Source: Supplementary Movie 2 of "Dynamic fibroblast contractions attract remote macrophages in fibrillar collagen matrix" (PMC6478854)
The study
The authors culture primary mouse cells on fibrillar collagen gels and test whether, and through which cues, macrophages respond to myofibroblasts (contractile fibroblasts) sharing the same matrix.

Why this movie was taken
It is part of the basic co-culture description. Myofibroblasts derived from lung fibroblasts are seeded very sparsely on a collagen gel (2 mg/ml, about 250 µm thick) with 2 µm beads at its surface as position markers. Bone marrow-derived macrophages, activated with lipopolysaccharide, are added on top at about 10 per myofibroblast. No inhibitor or fluid flow is described for this movie. Imaging is phase contrast, single panel, one image every 5 min; the listing says 6 h 10 min is shown from a 9 h recording, but the file has 80 frames, so the exact span is unsure. The listing describes macrophages false-coloured green and beads red; the last frame instead shows numbered multicoloured track lines over a grey image. These are probably cell tracks, with colours identifying individual tracks, but this is not stated. No clock or scale bar is visible in the first and last frames.

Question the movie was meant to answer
How, if at all, do macrophages and marker beads move over time on collagen that also carries a myofibroblast?

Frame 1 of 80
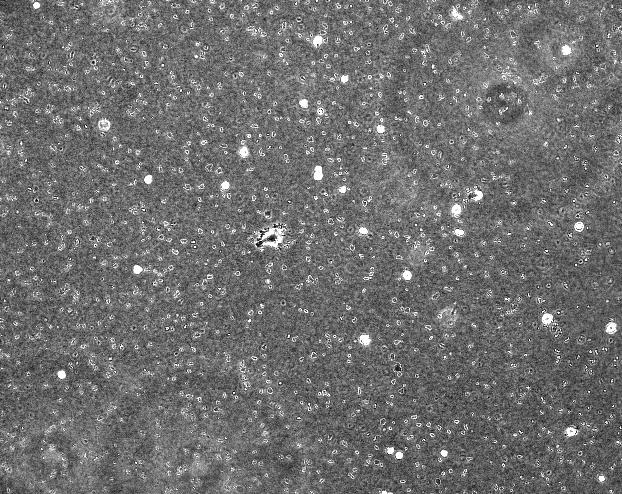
A myofibroblast shares a soft bed of collagen fibrils with scattered macrophages, and the movie asks whether the macrophages respond to it. In other work, myofibroblasts pull on collagen through integrin adhesions and actomyosin bundles rich in α-smooth muscle actin, and because fibrils are long and interlinked, that pull can displace matrix far beyond the cell. Myofibroblasts also secrete factors that can attract macrophages, which crawl by actin-driven protrusion. The macrophages could therefore follow a chemical cue, follow a mechanical one, wander at random, or be carried passively by moving gel. The surface beads help separate these last possibilities: they cannot crawl, so their motion reports the matrix.

At the start, the single large, irregular cell with ragged edges near the centre is probably the myofibroblast; it is attached but compact, with no long protrusions clearly resolved. Roughly two dozen compact, strongly refractile cells, probably macrophages, are scattered on all sides, from nearby to the far edges. Most are round, suggesting they have settled but barely spread or polarised, and they do not cluster around the myofibroblast. One smaller cell well off to one flank also has a ragged edge, so a second adherent, possibly contractile cell cannot be excluded. The many tiny outlined specks are probably the beads, with no obvious gathering toward the central cell. One frame cannot show whether it is already pulling.

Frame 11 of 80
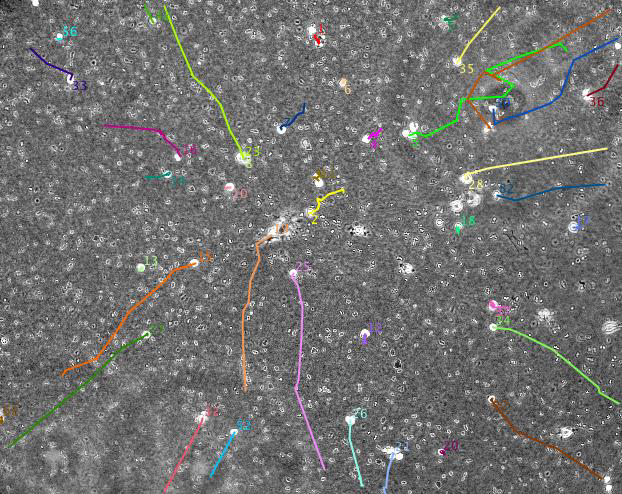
The myofibroblast is already pulling the collagen inward, and many macrophages move toward it from several sides. The beads converge on it from all around: in about 50 min those nearest shift roughly half a macrophage diameter, and the shift fades with distance but is still measurable some 20 macrophage diameters away. The pull starts in the first frames, as the cell stretches from compact to elongated, so the macrophages begin their runs in a matrix that is already under strain.

Most long macrophage tracks run inward, including those of cells absent at the start, and cell 19 has reached the myofibroblast after travelling about 16 cell diameters. That is far more than the gel itself moves, so these cells are crawling and not simply carried. Random wandering or a one-way current explains this convergence poorly. The response is uneven: cell 2 closes in gradually, 15 pauses and then advances, 3 takes a crooked route, and cells 10 and 13, though fairly near, barely move.

A second convergence point lies out on the flank where 28 and 82 head, beside the adherent cell there, so that cell is probably contracting too. Chemical and mechanical cues both remain possible. Some single-step jumps, notably cell 28's, seem too fast for ordinary crawling, so loose cells being carried, or tracking and timing errors, may contribute.

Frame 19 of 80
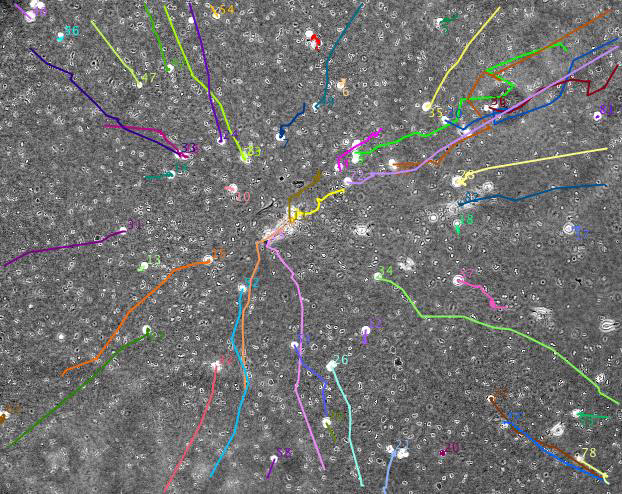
Macrophages keep converging on the central myofibroblast while it continues to draw the collagen in, and the first wave is now arriving: cells 2 and 25, plus the macrophage just beside 2, have joined it and stay there. Arrest on contact suggests adhesion to the myofibroblast or to the dense matrix around it. Cell 52 follows from below and cell 31 from the opposite flank to cell 34. Cell 37, nearly idle before, also starts inward, as does the macrophage leading the track bundle beside cell 3, so a weak early response need not mean a macrophage is unresponsive. Others stall short of the target, notably 23.

The beads still move inward from all sides, though more slowly than in the first 50 min. By now 10, 12, 13 and 18 have each shifted only about one cell diameter since the start, in the same direction as the beads around them and somewhat further. Roughly half or more of that creep is therefore passive carriage by the gel, whereas the long runs of other macrophages are mostly crawling.

Near cell 82, a rounded cell has spread into a streaked, elongated shape, and beads converge on it as well. It is probably a second contractile fibroblast, so cells 28 and 82 may be responding to this neighbour rather than to the central cell.

Cell 72's huge initial jump does not fit crawling and probably reflects drifting or linking error. The attracting cue remains unresolved.

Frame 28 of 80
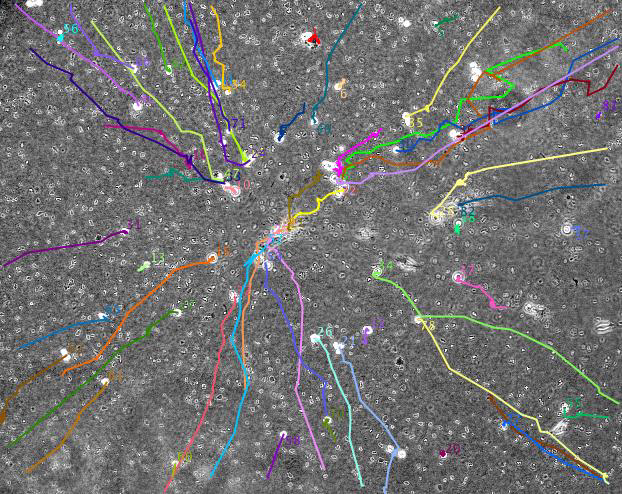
The second wave is arriving, but many macrophages now gather or stop short of the myofibroblast. Cell 52 reaches it and stays, and the macrophage behind it comes to rest just below. On the flank beyond cell 22, four macrophages, including 22, converge into a tight cluster a short way out, while 33, 47 and the macrophage that paused near them collect beside cell 10, which has hardly moved. Macrophages may therefore be adhering to or signalling to each other, or responding to a shared patch of matrix.

Cells 15, 31 and 34 hold almost still, even as cell 78 runs inward rapidly and meets 34's earlier path. Such stop-and-go behaviour in neighbours suggests adhesion and cell state gate the response, whatever the cue.

The central myofibroblast's pull is easing: beads still creep inward early in this interval, but their net shift is now small. The spread cell near 82 keeps drawing beads in, which supports its being a second contractile cell. Cell 28 runs to the inner end of this cell and stops against it, as a macrophage recruited by this neighbour would. Another cell, near 55, becomes streaked and may be spreading too.

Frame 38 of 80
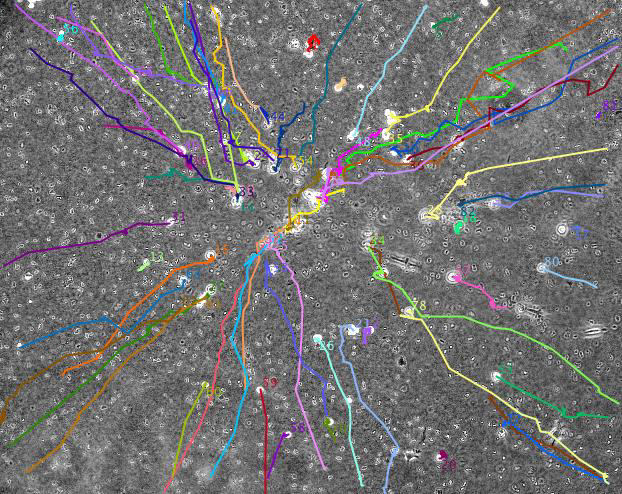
The halt outside the myofibroblast proves temporary: the cluster around cell 22 closes in and joins the macrophages along its long axis. Cell 31 pauses, then steps inward again, and 34 finally advances after a follower from 78's position meets it. These macrophages evidently kept their motility and sense of direction while paused.

Recruitment continues from all sides, with 48, 59, 60 and 80 approaching from farther out. Macrophages also collect at new staging points: 54 and 71 beside 7 and 69, and several around 29 near the still-stalled 15. Shared matrix tracks or macrophage-to-macrophage signals could explain this, but neither is visible. Cells 26 and 27 barely move, so responsiveness remains mixed.

The beads around the central myofibroblast have almost stopped moving inward, so the gel there has probably reached a strained steady state, yet macrophages keep coming. Continued bead movement is thus not needed for arrival; held strain, pulls too small to see, or a secreted factor could all sustain it.

Other cells are contracting. Beads still converge on the spread cell near 82, and near the lower edge, beside 20 and 21, a round cell flattens and sends out branching processes, the shape of a newly spreading fibroblast. Cell 55 leaves the streaked cell beside it and heads centrally.

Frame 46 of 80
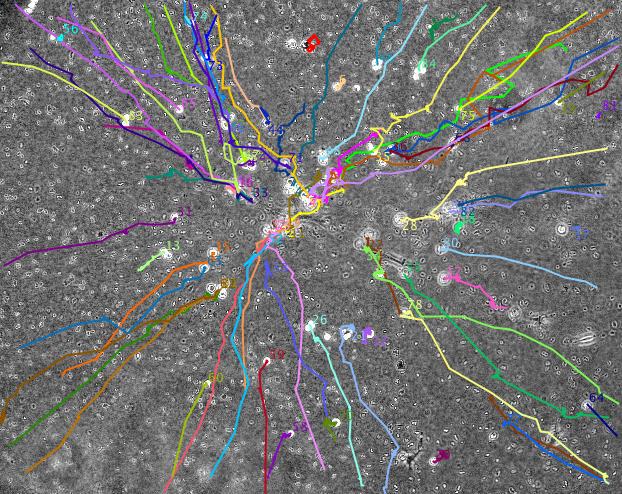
The myofibroblast keeps recruiting macrophages well after the first arrivals, so its cue has neither run out nor been masked by the macrophages already on it. The staging group around 54 and 71 breaks up as 54 steps across to join the macrophages along the myofibroblast, and 48 closes in, then holds just short. Cell 13, long idle, now moves inward, again arguing that quiet macrophages are often slow to respond rather than unable. New cells, including 83, 84 and 75, head in from the periphery.

The strongest new pull comes from elsewhere. The branched cell at the lower edge, beside 20 and 21, finishes spreading and draws the surrounding beads sharply toward itself, about 40% of a macrophage diameter in 40 min, which marks it as contractile. The few macrophages near it do not rush in: 20 creeps slightly toward it, and 12, farther away, stays put. Contraction nearby does not guarantee a fast response. Beads close to the central cell show little net motion.

Movement remains intermittent: 80 covers most of its path quickly and then stops, level with the spread cell near 82, while 15, 31, 60 and the pair around 34 barely advance. Cell 55's leap toward 34's path within one step again looks too fast for crawling, so drifting or mislinking is likely.

Fine streaks flank the myofibroblast, possibly collagen aligned by traction, though thin protrusions could look similar. The cue is unresolved.

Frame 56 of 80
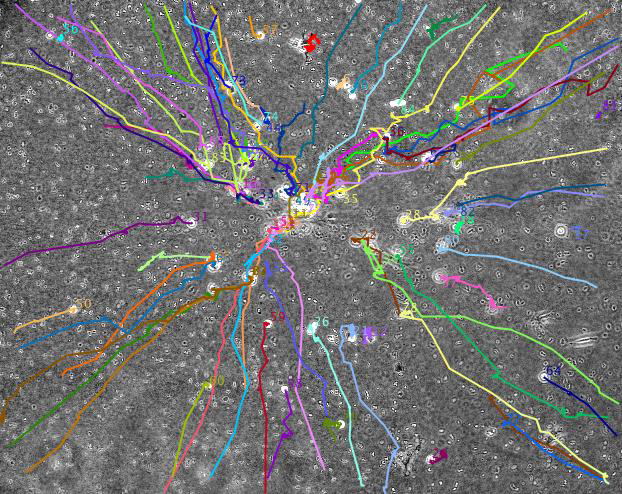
The myofibroblast is still drawing in macrophages, and those waiting nearby now join it. Cell 49, paused just outside, moves in quickly once it restarts, and 71 closes in with it, so the aggregate along the myofibroblast thickens. Cell 35 leaves its staging group and stops just short. Late arrivals repeat the pattern: 74, 83, 84 and 59 advance, 64 comes in from the far edge, and 50 and 57 enter heading inward. The guidance therefore still reaches macrophages well away from the myofibroblast.

Macrophages also keep stopping beside one another. Cell 13 moves rapidly and then halts against the group with 15, 70 settles beside the idle cell near the upper edge, and 36 sidesteps to a neighbour rather than going inward. Local adhesion or signalling probably competes with the central cue, though shared matrix could do the same. Cells 28, 30 and 75 barely move.

The collagen is now pulled from several places. Beads near the central cell hardly move, but those around the lower-edge cell and the cell near 82 still shift inward. At the upper edge, the cell beside track 1 puts out dark processes and begins to gather the beads around it, so it too is probably a contractile cell. Macrophages between these cells feel more than one source of strain, which may help explain why some stop short. A chemical or mechanical cue still fits.

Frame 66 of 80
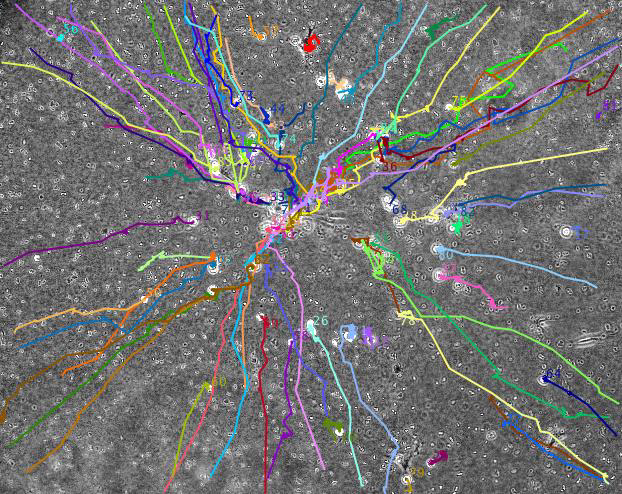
Recruitment continues but is becoming slower and more local: the myofibroblast still draws macrophages inward, though many now end up beside other macrophages rather than on it. Cell 50 makes a long inward run, 74, 73 and 58 advance, and 68 restarts sharply and stops near the idle 28. Cell 84 joins the group by 36, and 55 settles with the group around 34. Cells 26, 31, 59 and 64 barely move.

Arrived macrophages are not locked in place. The dense cluster at the myofibroblast's upper end thins while refractile cells build up nearer its middle, so contact probably slows crawling without abolishing it; movement of the myofibroblast itself could contribute.

Fine streaks fan out farther from one flank, consistent with traction-aligned collagen or thin protrusions. The macrophages facing that flank, 28 and those around 34, still do not cross the gap, so visible streaks alone do not predict arrival.

The gel around the central cell is nearly still, neither drawn further in nor clearly springing back, so it probably holds the strain it built earlier. Clear bead convergence persists at the upper-edge cell by track 1, which has spread further. At the lower edge, a macrophage that entered from outside the field now rests against the branched cell, so that cell may be gathering macrophages as well.

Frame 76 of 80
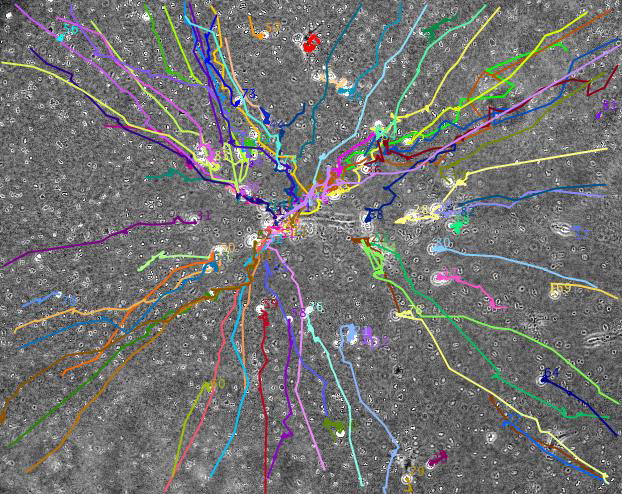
The myofibroblast is still guiding macrophages, but most now travel short distances. The streaks on its facing flank lengthen markedly, and 68 crosses the gap in steps until it meets their outer end. Farther out on that flank the beads move inward, along the line of the streaks, by about a third of a macrophage diameter. That fits renewed traction along this axis, from the myofibroblast or from the spread cell near 82, while the gel on the other sides stays almost still. The streaks resemble a thin spread cell process as much as traction-aligned collagen; either could offer 68 a nearer target or a path, but neither shows which cue steers it. Nearby 28 only shuttles in and back, and 34's group stays put, so the response remains uneven.

Elsewhere 75 advances along the upper track bundle, 36 leaves its neighbour for the myofibroblast, and 33 and 74 close in. Cell 50 finishes its run against the group around 15, while 69 enters from the far edge, moves inward, then falters.

A long-idle macrophage beyond 18, on the same outer flank, turns from round to streaked, so spreading is not unique to the fibroblast-like cells. Beads keep gathering at the upper-edge cell by track 1.

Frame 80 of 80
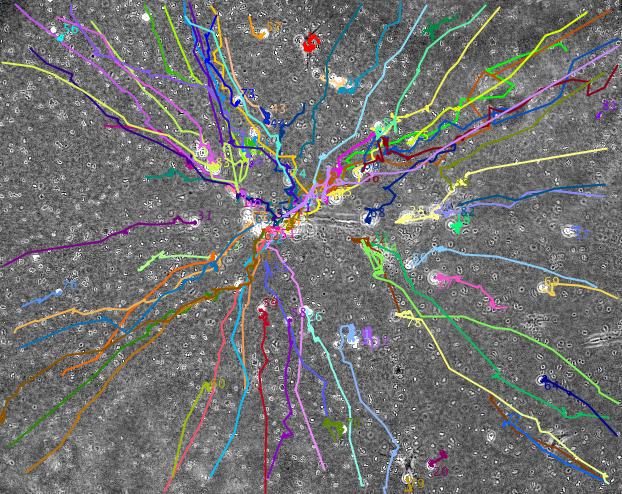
The myofibroblast is still attracting macrophages at the end, and it now recruits some that had long been stalled. The group around 15, which 13 and 50 had joined, sets off almost together: it barely moves at first, then crosses the remaining gap in the last two steps and piles up against the myofibroblast's near side. A shared release from adhesion, contact signalling or a small pull on the fibrils could synchronise them; none is visible. Beads on that side shift hardly at all, so a large sudden strain is unlikely. Their departure supports reading such halts as pauses rather than lost responsiveness.

Cell 80 also restarts, heading obliquely inward, and 74 moves closer. Cell 68 stays at the outer end of the lengthened streaks, while 31, 64 and most of 34's group hold, so the response remains uneven. The streaked macrophage beyond 18 rounds up again, so its shape was transient.

Over the whole movie, beads and macrophages both converge, but differently. The gel moves by at most about a macrophage diameter or two, mostly in the first two hours, whereas many macrophages travel ten or more diameters and keep arriving after the gel has settled. Passive carriage therefore explains only the slow creep of idle cells, and guided crawling explains the long runs. The early, far-reaching strain makes a mechanical cue plausible here, but the movie cannot separate it from a chemical one.

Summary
A probable myofibroblast pulls the collagen toward itself while macrophages crawl to it, in runs separated by pauses. Times assume 5 min per frame; one frame (35) nearly repeats the one before. At 0 min macrophages are scattered, mostly round and not clustered around it. In the first 50 min the myofibroblast elongates and the beads converge on it from all sides, by about half a macrophage diameter nearby and less out to some 20 diameters; many macrophages head inward. The first wave has arrived and stayed by about 1 h 30 min. The bead movement slows and has almost stopped around the central cell after about 2 h 15 min. From then on macrophages increasingly stop beside one another short of the target; some groups later move on. Recruitment continues at 3 h 45 min, including cells entering from the periphery, but is slower and more local by 5 h 25 min. The myofibroblast is not alone: beads also converge on a spread cell near 82 from the start, on a branched cell at the lower edge from about 3 h, and on a cell at the upper edge after about 3 h 45 min. Streaks extend from one flank, and by about 6 h 15 min cell 68 meets their outer end. Near 6 h 35 min the group around cell 15 moves in. Several macrophages barely move throughout.

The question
Both macrophages and beads move toward the myofibroblast, but on different scales. Many macrophages come from nearly all directions and far across the field: frame 1 shows the scattered start, frame 19 the converging tracks and first arrivals, and frames 46, 66 and 80 continued recruitment. The beads show the gel being drawn in, mainly in frames 1 to 23, by roughly one macrophage diameter near the cell and up to about two in places. Macrophages commonly travel ten or more diameters, so most of their motion is crawling; near-idle cells such as 10, 12, 13 and 18 drift with the beads, so part of their small inward shift is passive. Not all cells respond. Recruitment outlasts visible bead motion, so a held strain, pulls too small to see, or a secreted factor could sustain it. A few sudden jumps may be drift or linking errors, and there is no visible scale. Other contractile cells share the field, so not every track need be aimed at the central one. Without a field lacking a myofibroblast, or any inhibitor, this movie cannot separate mechanical from chemical guidance. A later review of earlier results says fibroblast contractions transmitted through soft fibrous collagen lure macrophages (PMC11498225), which fits the bead field seen here.

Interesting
Several cells act as separate centres of contraction, each starting at its own time. The lower-edge cell pulls hard near 3 h 10 min to 3 h 45 min yet draws few macrophages quickly. I am confident of the bead convergence, less so that these are all fibroblasts. Staining for α-smooth muscle actin after imaging would identify them, and comparing arrivals with each cell's pull would test whether strain predicts recruitment.

Macrophages reuse routes: several tracks bundle along the same corridors by frame 46. Aligned fibrils or trails left by earlier cells could guide them, though shared entry points could also bundle tracks. I am moderately confident of the pattern, not its cause. Reflectance imaging of collagen before and after passage, with randomised starting positions, would test this.

Macrophages pause in groups, and the group around cell 15 later advances together while beads on that side barely shift. Contact signalling, local adhesion or a very small fibril strain could release them. I am fairly sure of the pausing but less sure of synchrony, seen clearly once. Faster imaging with bead-displacement mapping, with and without adhesion blocking, could separate these.

The streaks on one flank lengthen between frames 46 and 80, ending near cell 68, while beads farther out move inward along the same line. They could be a thin myofibroblast process or traction-aligned collagen. My confidence is low. A membrane label with collagen reflectance would identify them; laser-cutting them would test their role.

